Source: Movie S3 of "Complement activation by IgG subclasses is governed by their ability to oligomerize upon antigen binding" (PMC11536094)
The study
The authors compare the four human IgG subclasses on antigen-bearing membranes, using high-speed atomic force microscopy (HS-AFM), quartz crystal microbalance and complement lysis assays. There are no cells in this movie.

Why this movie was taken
It allows single IgG1 assemblies to be followed over time, for comparison with similar movies of IgG3. Anti-DNP IgG1 is bound to a supported lipid bilayer containing DNP-labelled lipids (gel phase) and scanned in liquid at room temperature in tapping mode. There is no fluorescent marker: colour is height, dark low and bright high, with a stated range of 0-13 nm. Single panel, 2 s per frame, stated scan 200 x 200 nm (100 x 100 pixels); no clock or scale bar. The caption names one IgG1 hexamer and one IgG1 monomer, but nothing is labelled in the frames and more objects enter at the edges. The large object looks wide for a 200 nm scan, so scale and match to the caption are somewhat unsure.

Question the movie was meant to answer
How high do the IgG1 assemblies stand above the membrane, and how do their height, shape and position behave over time?

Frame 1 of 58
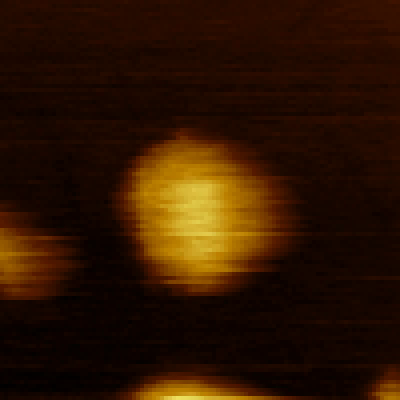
IgG1 antibodies here hold onto DNP haptens carried by lipids in a gel-phase bilayer, where slow lipid diffusion should help keep them in place. Each IgG1 has two antigen-binding Fab arms joined by a hinge to one Fc. From other work, IgG1 can bind with one or both arms, and neighbouring Fcs can associate laterally into oligomers up to hexamers. A hexamer raises a ring of Fcs above the surface that the six-headed C1q can bind multivalently, starting the classical complement cascade. No complement signal is followed here; the movie tests how tall and how steady these platforms are.

At the start, one large assembly already stands alone on nearly flat membrane. Its centre reaches roughly the upper part of the 13 nm range and slopes to a lower periphery, as expected if Fcs are held over splayed Fabs. It is probably the captioned hexamer, but no six subunits or central hole are resolved, and its apparent 80-90 nm width exceeds a hexamer's, so tip broadening, a scale error or a larger cluster remain possible. A lower object cut off by the left edge may be the monomer, and other tall material enters at the bottom. The ragged flanks may reflect mobile Fabs or tip-sample noise; one frame cannot separate them.

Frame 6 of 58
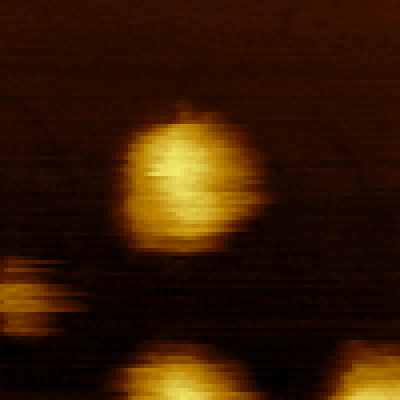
The large IgG1 assembly holds together through these 10 s: it stays one compact, tall body and neither sheds nor gains a visible piece. Its height rises and falls from scan to scan without a trend, and small projections appear and disappear along its rim. Fabs and Fcs flexing at their hinges could produce this, but tip noise and shifts in the background level could too, so I would not read a structural change into it.

It shifts by roughly 15 nm at the stated scale, but the tall neighbouring material shifts similarly, so most of this is probably stage drift. The lower, smaller object goes the opposite way, ending about 30-40 nm farther back relative to them, mainly in the first few scans. If it is the monomer, it may be stepping between haptens as one Fab releases and rebinds, as described for IgG on other antigen-bearing surfaces. Pushing by the tip remains possible. A multivalently held assembly should be harder to move, which fits the contrast.

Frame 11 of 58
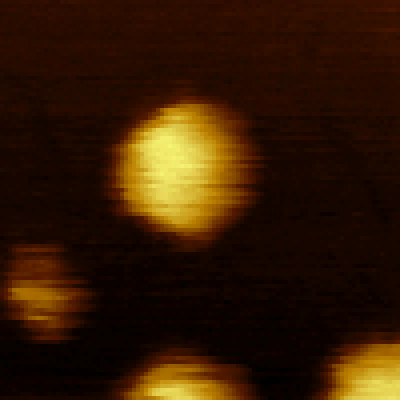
The smaller IgG1 object stays on its antigen surface but keeps shifting, while the large assembly remains compact. Relative to that assembly, the small one moves about 15 nm at the stated scale in the first two scans, then drifts most of the way back along one direction, so it wanders locally rather than walking away. In the scan after the previous frame its outline is abruptly offset partway through, and its edges are often broken from line to line, as if it moves during imaging. Rocking on one bound Fab, or one arm releasing and rebinding DNP, would fit; tip pushing would too.

Its whole outline is now in view, about 6 nm tall and 45 nm wide, far too wide for a true monomer. Because both objects look oversized, tip broadening or a scale error becomes more likely, and the monomer-hexamer pairing stays plausible.

The large assembly now stands taller and narrower. Its crest reads 10-11 nm above the membrane, against 8-10 nm in the first 10 s, and its width at half height falls from nearly 70 to about 60 nm with its volume almost unchanged. This looks like the same IgG1 standing more upright, perhaps with Fcs gathered higher over the Fabs, rather than gain of subunits. The tip pressing less hard could do the same, although the small object did not become clearly taller.

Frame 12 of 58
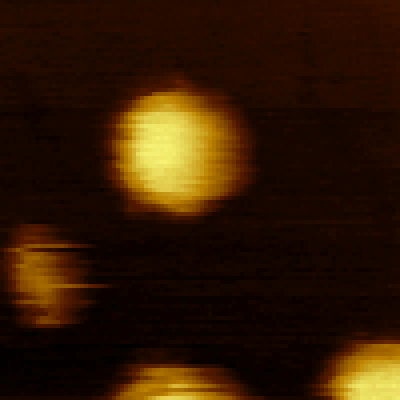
Over these 2 s the small IgG1 object and the large assembly keep their places relative to each other: both appear about 10 nm farther from the tall material at the bottom edge, with their own separation unchanged within a few nanometres. Two independent assemblies are unlikely to step together, so uneven drift within the scan is the likelier cause. This also weakens my previous note: the small object's 15 nm wandering is not far above this distortion, so only part of it may be real stepping between haptens.

The large assembly stays tall and compact. Its flank, broken from line to line in the previous scan, is smoother now, and its outline is slightly shorter; neither change outlasts the usual fluctuation, so I see no Fc ring rearranging. The small object remains lower and is crossed by isolated streaks about one scan line long, roughly 20 ms each. A Fab or Fc briefly swinging or being dragged would fit, as would the tip momentarily losing track of the surface.

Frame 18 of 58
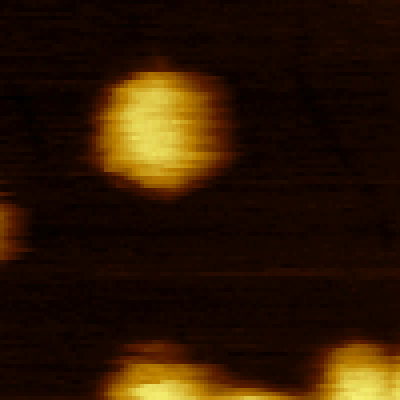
The small IgG1 object is moving over the membrane on its own, while the large assembly stays anchored. The large assembly and its tall neighbour at the bottom edge shift together by about 10-15 nm, as drift would produce. The small object first edges nearer the large one over three scans, then recedes about 25-30 nm along the fast-scan direction in the next three. This displacement accumulates and exceeds the shared distortion, so my last note was too cautious about real motion. One Fab releasing and rebinding a nearby DNP could move it this way, as could a push from the tip. Its visible part shrinks because it is leaving the field, not necessarily because it unbinds.

The large assembly's rim turns pointed and rounded again between scans, and its crest reads slightly lower than before, within earlier fluctuations. Flexing Fabs or noise would suffice. Its persistence and lack of comparable independent movement fit many simultaneous antigen bonds, though its subunit number remains unresolved.

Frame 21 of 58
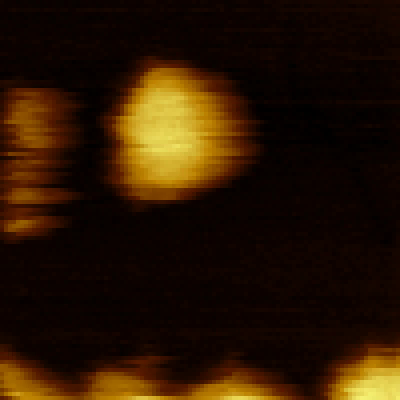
The small IgG1 object has stayed on the membrane and is now at its most mobile. It comes back into the field, which supports my view that it had left the field rather than unbound. Relative to the large assembly it closes about 15-20 nm along the fast-scan direction over the first 4 s, then shifts some 25 nm along the slow-scan axis in the latest scan. In that scan it is stretched to nearly 80 nm along the slow-scan axis and cut by lines where it almost vanishes. It was probably jumping between sites while being imaged, as expected if one Fab holds while the other releases and rebinds DNP. A second molecule beside it, or dragging by the tip, would look similar.

The large assembly and its tall neighbour at the bottom edge share a drift of roughly 10 nm. Its outline turns from round to lopsided without loss of height, so nothing shows its Fc platform coming apart. Beside that neighbour, the other edge material becomes separate peaks within one scan and stays so, suggesting that some assemblies there also move, though most of each is out of view.

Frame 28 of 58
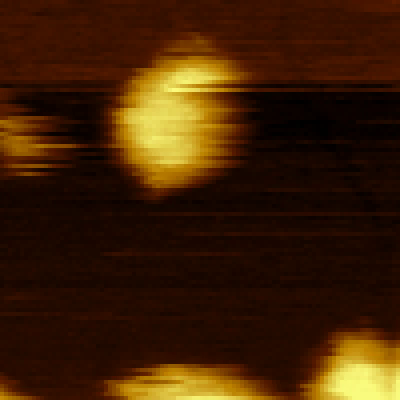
Both smaller IgG1 objects keep moving over the antigen surface while the large assembly shifts far less. The small object beside it is compact again within one scan of its stretched appearance, which favours one jumping object over two molecules side by side, though a second could have left. In the last few scans it moves about 15-20 nm back and forth along the slow-scan axis, a local search that repeated Fab release and DNP rebinding would explain, as could tip contact.

At the bottom edge, a lower object reaches roughly 45 nm into the field, then withdraws within the last 4 s into a broad mound. Its tall neighbour barely moves, so drift cannot explain this; it is probably loosely held IgG1. The separate peaks I called lasting have therefore rearranged again.

The large assembly stays compact but may not be fixed. A thin, faint groove in the bilayer, possibly a gel-phase packing boundary, gives a reference in the lipid itself; the assembly's centre now lies about 57 nm from it, against nearly 65 nm at the start of this interval and more than 70 nm in the first half minute. A few Fab bonds exchanging at a time could move it, as could the tip. Its apparent final rise is not Fc growth, because the bare membrane baseline jumps too.

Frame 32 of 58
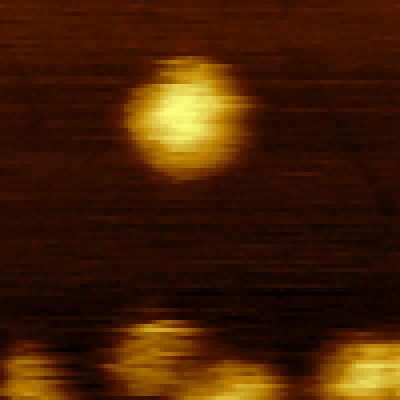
The small IgG1 object beside the large assembly has left its place. It is gone 2 s after the previous frame and stays absent through four scans. It was half out of the field, so it may have stepped off again, as it did before; unbinding of its last Fab or removal by the tip would look the same.

The loosely held IgG1 at the bottom edge is back within one scan, reaching nearly 50 nm into view. It shifts about 15 nm sideways, separates from its taller neighbour, then backs against it again, while that neighbour and the large assembly move only a few nanometres. Repeated contact without lasting attachment gives no sign of stable Fc-Fc association. The broad mound I described was therefore probably these two objects merged in outline. A third low object, 6-8 nm tall, slides some 15 nm farther into the near corner. It was already at that border while the small object was still beside the large assembly, so it is a different molecule, and more than one IgG1 here is loosely held.

The large assembly looks rounder and shorter, about 65 nm long, with a central peak rather than a hole. No fragment is seen leaving, so baseline and tip effects explain this better than subunit loss.

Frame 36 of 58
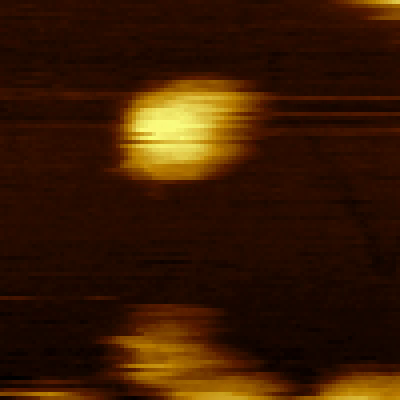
The large IgG1 assembly keeps its tall core, but its outline changes with almost every scan. About 65 nm long at first, it becomes waisted, then broad at over 70 nm, and ends near 50 nm with one edge cut off along a scan line. Size changes that reverse within 2 s, with no piece seen leaving or joining, are poor evidence for IgG1 exchange. Flexing Fabs may contribute, but a rocking assembly or drift and tip jumps during the scan explain the sharp edge better. The rounder, shorter form I noted did not last.

The bottom-edge neighbours drift outward by about 15 nm, and tall material enters at the opposite edge, as the same drift would produce. The large assembly follows by only about 6 nm and ends roughly 10 nm closer to the bilayer groove than it began. It may have slipped over its antigen bonds while the membrane moved under it, but distortion within these uneven scans could account for part of this. The loosely held IgG1 resists the drift more: it merges with its neighbour, protrudes, pulls back, then protrudes again, ending roughly 20 nm farther out relative to it. Weak, renewable Fab-DNP contacts would allow this, as would tip pushing. The small IgG1 beside the large assembly has not returned.

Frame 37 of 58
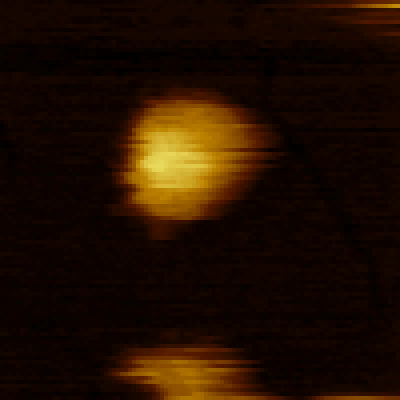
The large IgG1 assembly moves with its antigen membrane while the whole surface drifts by about 15-20 nm. Its crest and far flank and the bilayer groove all shift compatibly along the slow-scan axis, and its centre stays about 50 nm from the groove; the loosely held IgG1 at the bottom edge moves the same way by a little less. The assembly's bonds therefore hold through this scan, which is stronger evidence than comparison with other IgG1, though it covers only 2 s.

The assembly is again about 65 nm long, so its 50 nm form was no lasting loss of subunits. Its crest reads lower, but so does the bare membrane, giving no sign of Fc collapse. A low projection about 15 nm wide recurs beyond the sharp flank, so this may be more than a one-scan tip jump: perhaps a splayed Fab, though a tip-shape artefact could repeat too.

The loosely held IgG1 pauses, moving mainly with the drift. The small IgG1 has not returned.

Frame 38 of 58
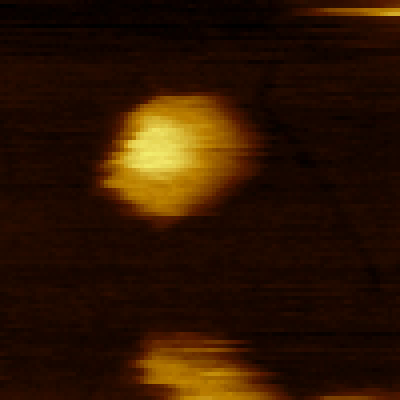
The loosely held IgG1 at the bottom edge resumes moving: over these 2 s it slides roughly 10-13 nm along the fast-scan axis while the large assembly's outline moves about 10 nm the opposite way. Opposed shifts rule out a single uniform drift. Fab release and DNP rebinding could move the loose object, as could the tip.

The large assembly's own shift is harder to read. The bilayer groove moves only a few nanometres, and the crest shifts less than the outer edges along the fast-scan axis, so the assembly may be rocking or re-spreading its Fabs on its antigen bonds. This softens my last note: it is held in place, but perhaps not rigidly. Distortion within the scan remains possible.

Its crest reads higher, but so does most of the bare membrane, so its Fcs need not have risen. The low projection persists, shorter, behind the same sharp flank; a splayed Fab and a tip artefact both still fit. The small IgG1 has not returned.

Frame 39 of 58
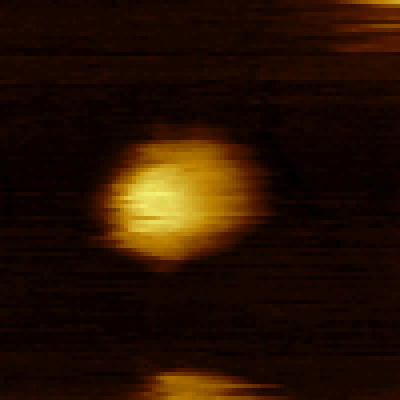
The large IgG1 assembly is carried about 20-25 nm along the slow-scan axis without coming apart. Its crest and both flanks move almost equally, and the loosely held IgG1 at the bottom edge shifts by about 20 nm, so drift of the surface explains most of this better than antibodies stepping between haptens. The loose object makes no clear independent move this time. The bilayer groove is fainter but can still be traced, and the assembly's centre stays about 55 nm from it, which also favours drift of lipid and antibody together.

The assembly stays about 60-65 nm long with its crest off-centre, so I see no fresh sign of the rocking I suggested last time. A low fringe now borders the opposite flank too, also ending at a sharp scan line. This weakens my single splayed Fab reading and favours a tip-shape or tracking effect, though Fabs could lie on both sides. Brief line breaks cross the crest without a lasting loss of height.

The same drift brings in material at the far edge, seen as broken streaks. It could be mobile IgG1 or poor tracking. The small IgG1 remains absent.

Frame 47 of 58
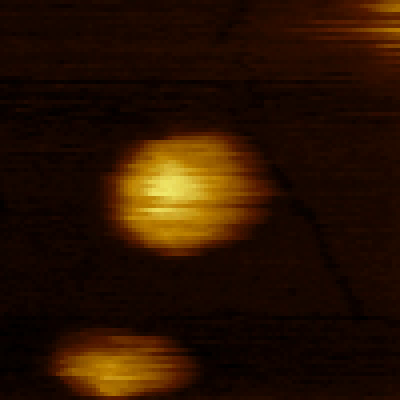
The loosely held IgG1 at the bottom edge becomes much more mobile. It hovers at the border for several scans, then over about 8 s slides some 35 nm along the fast-scan axis and moves into the field, nearly whole and lower than the large assembly, about 7 nm against 10 nm. The large assembly shifts only about 5 nm overall, mostly the opposite way, so drift cannot explain this; Fab release and DNP rebinding, or tip pushing, could. The loose object's roughly 65-75 nm length may include motion blur, and it could be the former neighbour.

The large IgG1 assembly also moves: its crest and flanks approach the bilayer groove by about 10 nm, mostly in a single scan at 84-86 s, until they nearly touch it. Both lie on the same scan lines, so drift should not separate them. Anchoring within one scan therefore does not last: this assembly may step or creep as its Fab bonds renew, unless the groove itself reshapes. It keeps its size and tall centre, with no sign of subunit loss. The small IgG1 has not returned.

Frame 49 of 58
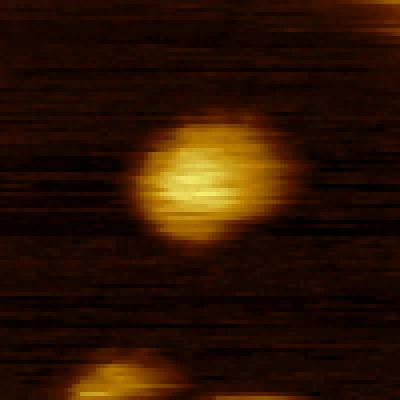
The large IgG1 assembly keeps creeping across the membrane. Over these 4 s its crest and both flanks move about 13 nm along the fast-scan axis, in two similar steps, plus about 6 nm along the slow-scan axis in the first 2 s. In that first scan the bilayer groove stays nearly still while the assembly's flank reaches and covers its upper part, which strengthens my creep reading. The groove is then hard to see in noisier scan lines, but what remains lies where it was, so the second step probably also crosses the lipid. In all, the assembly's centre comes from about 45 to about 30 nm from the groove. Fab bonds exchanging a few at a time could move the assembly without releasing it; tip force could too.

The loosely held IgG1 holds position for one scan with broken edges, then pulls back about 10 nm toward the border while the large assembly does not follow. A separate object now edges in beside it, perhaps its former neighbour.

The large assembly's crest looks broader, but line-to-line baseline jumps make Fc rearrangement doubtful.

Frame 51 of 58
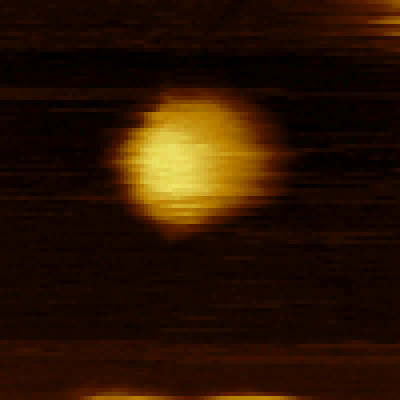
The loosely held IgG1 at the bottom edge and the large assembly now move at different times, so each seems to be shifting on its own antigen bonds. In the first 2 s the loose object withdraws about 15 nm to the border while the large assembly's near flank stays put; weakly held Fabs rebinding DNP could allow this, as could the tip. In the next 2 s the large assembly shifts about 10 nm along the slow-scan axis, away from that border. Over both scans it also slips back some 9 nm along the fast-scan axis, so the advance of the last scans stops. Together these moves run mostly along the bilayer groove, and the distance to it stays near 30-35 nm. The border objects do not follow it inward, and material in the far corner enters rather than leaves. Uniform drift cannot explain this, which favours creep, but the groove gives no measure of movement along its own length, so distortion within the scan remains possible.

The assembly's outline becomes broader, by roughly a tenth in area at half height, without losing height. IgG1 spreading or joining could do this, but no piece is seen to arrive. Its broad crest lasts, though its shape changes, so I was too quick to blame baseline jumps alone: Fcs may be settling into a different tilt. The off-centre crest and long slope could also be tip-tracking lag.

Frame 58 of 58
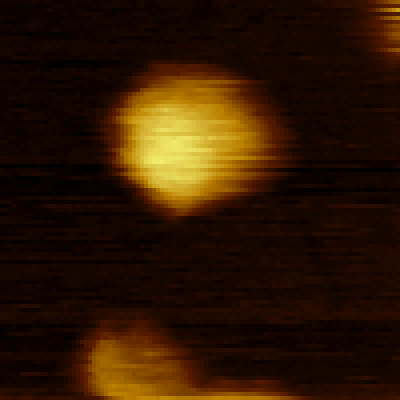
The loosely held IgG1 at the bottom edge keeps roaming over the antigen surface while the large assembly stays whole nearby. The loose object dips in and out of the field for several scans. In the last 4 s it advances about 25 nm along the slow-scan axis, against roughly 10 nm in the same direction for the large assembly. The object beside it at the border does not advance, so simple drift is a poor explanation for either; Fab release and DNP rebinding, or tip pushing, would fit.

The large assembly slips back some 8 nm along the fast-scan axis, then recovers it, so the creep I described is not steadily directed. Relative to the faint bilayer groove its centre backs off to about 40 nm, then ends at 25-30 nm. It remains tall, about 10.5 nm above the membrane, and stays broad: its area at half height is about a quarter above its value around 80-95 s. It widens on the slow-scan axis as well as the fast one, so tip lag alone does not explain this; spreading of its Fabs, unseen gain of IgG1 or a blunter tip would. The loose object, clearly lower, now has the same off-centre crest and long slope, which favours tip lag over the Fc tilt I suggested.

The small IgG1 has not returned. Over nearly 2 min the large assembly has persisted while smaller objects wandered, as many simultaneous antigen bonds would predict, though its hexamer identity remains unproven.

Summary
IgG1 holds DNP lipids through its Fab arms. From other work, neighbouring Fcs can associate into oligomers up to hexamers, raising a platform that C1q binds multivalently. Here one large, tall assembly, probably the captioned hexamer, persisted from 0 to 114 s without visibly shedding or gaining a piece. Its outline changed between scans, for example to a 50 nm form at 70 s that reversed at once. Slower changes lasted: it became taller and narrower over the first 20 s and broader again after about 98 s.

The lower IgG1 beside it, perhaps the monomer, wandered on its own, was most mobile near 40 s, and was gone by 56 s, either out of the field or unbound. Another loosely held object at the bottom edge roamed from about 50 s to the end, repeatedly meeting its neighbour without visibly lasting attachment. The large assembly itself crept toward a bilayer groove, unevenly: its centre lay 75-80 nm from the groove at first, about 55 nm near 80 s and 25-30 nm at the end. It is held firmly but is not fixed. Fab release and DNP rebinding would explain both kinds of movement, with more bonds slowing the assembly; tip forces could contribute.

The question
Largely, within the limits of scale and tip. Read from the stated height range, the large assembly's crest stands 8-10 nm above bare membrane in the first 10 s and then steadily 10-11 nm (frames 1-5, 11, 18, 39, 58). The lower objects stand about 6-7 nm (frames 11, 47, 58). Baseline jumps make single-scan changes of 1 nm unreliable.

Its shape stays compact with a tall centre. Its width at half height is nearly 70 nm at first, about 55-60 nm for most of the movie, and 60-70 nm from frame 50, while the rim fluctuates reversibly (frames 32-37). No subunits or central hole are resolved. Its position is mostly shared drift plus about 45-50 nm of net creep, while lower objects move more freely (frames 18-21, 43-58).

In the companion IgG3 movies, hexamers also stand about 10-12 nm high in one and 10-15 nm in another, and the lowest objects, taken as the captioned monomers, stand 5-6 nm. The IgG1 heights are therefore similar, and they support the hexamer and monomer labels. IgG3 monomers there look only 20-25 nm wide at the same stated scan size, against 45 nm here, so a blunter tip or a wrong scale probably inflates the IgG1 widths and distances.

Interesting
The large assembly approached and partly covered the bilayer groove while its tall core persisted. It may creep by exchanging Fab bonds a few at a time while staying assembled, which could let a complement platform search for antigen. Simulations of single flexible IgGs likewise have the free arm exploring the surface for a hapten (PMC4788199). I am fairly confident of the approach but not its cause, because the tip could push and the groove could reshape. Fixed fiducials and varied DNP density would test it.

Lower objects wandered more than the tall assembly, suggesting that mobility falls as antigen bonds increase. I am fairly confident of the contrast but not its cause, since the tip could push weakly held IgG1. Tracking many objects at several tapping forces, with monovalent Fab as a control, would separate these.

The assembly gained about 1.5 nm of height while narrowing at nearly constant volume, and broadened late at constant height. Fcs gathering higher and Fabs spreading later would fit, but so would changes in tip force or tip shape. Confidence is low; imaging a rigid reference particle in the same field would decide.

The loosely held IgG1 met its neighbour repeatedly without visibly lasting attachment (frames 28-36). Contact alone may not suffice for Fc-Fc association if orientation or bound-arm number is wrong. Confidence is low, as both were cut by the edge. Wider scans comparing Fc mutants that enhance or block hexamers would test it.

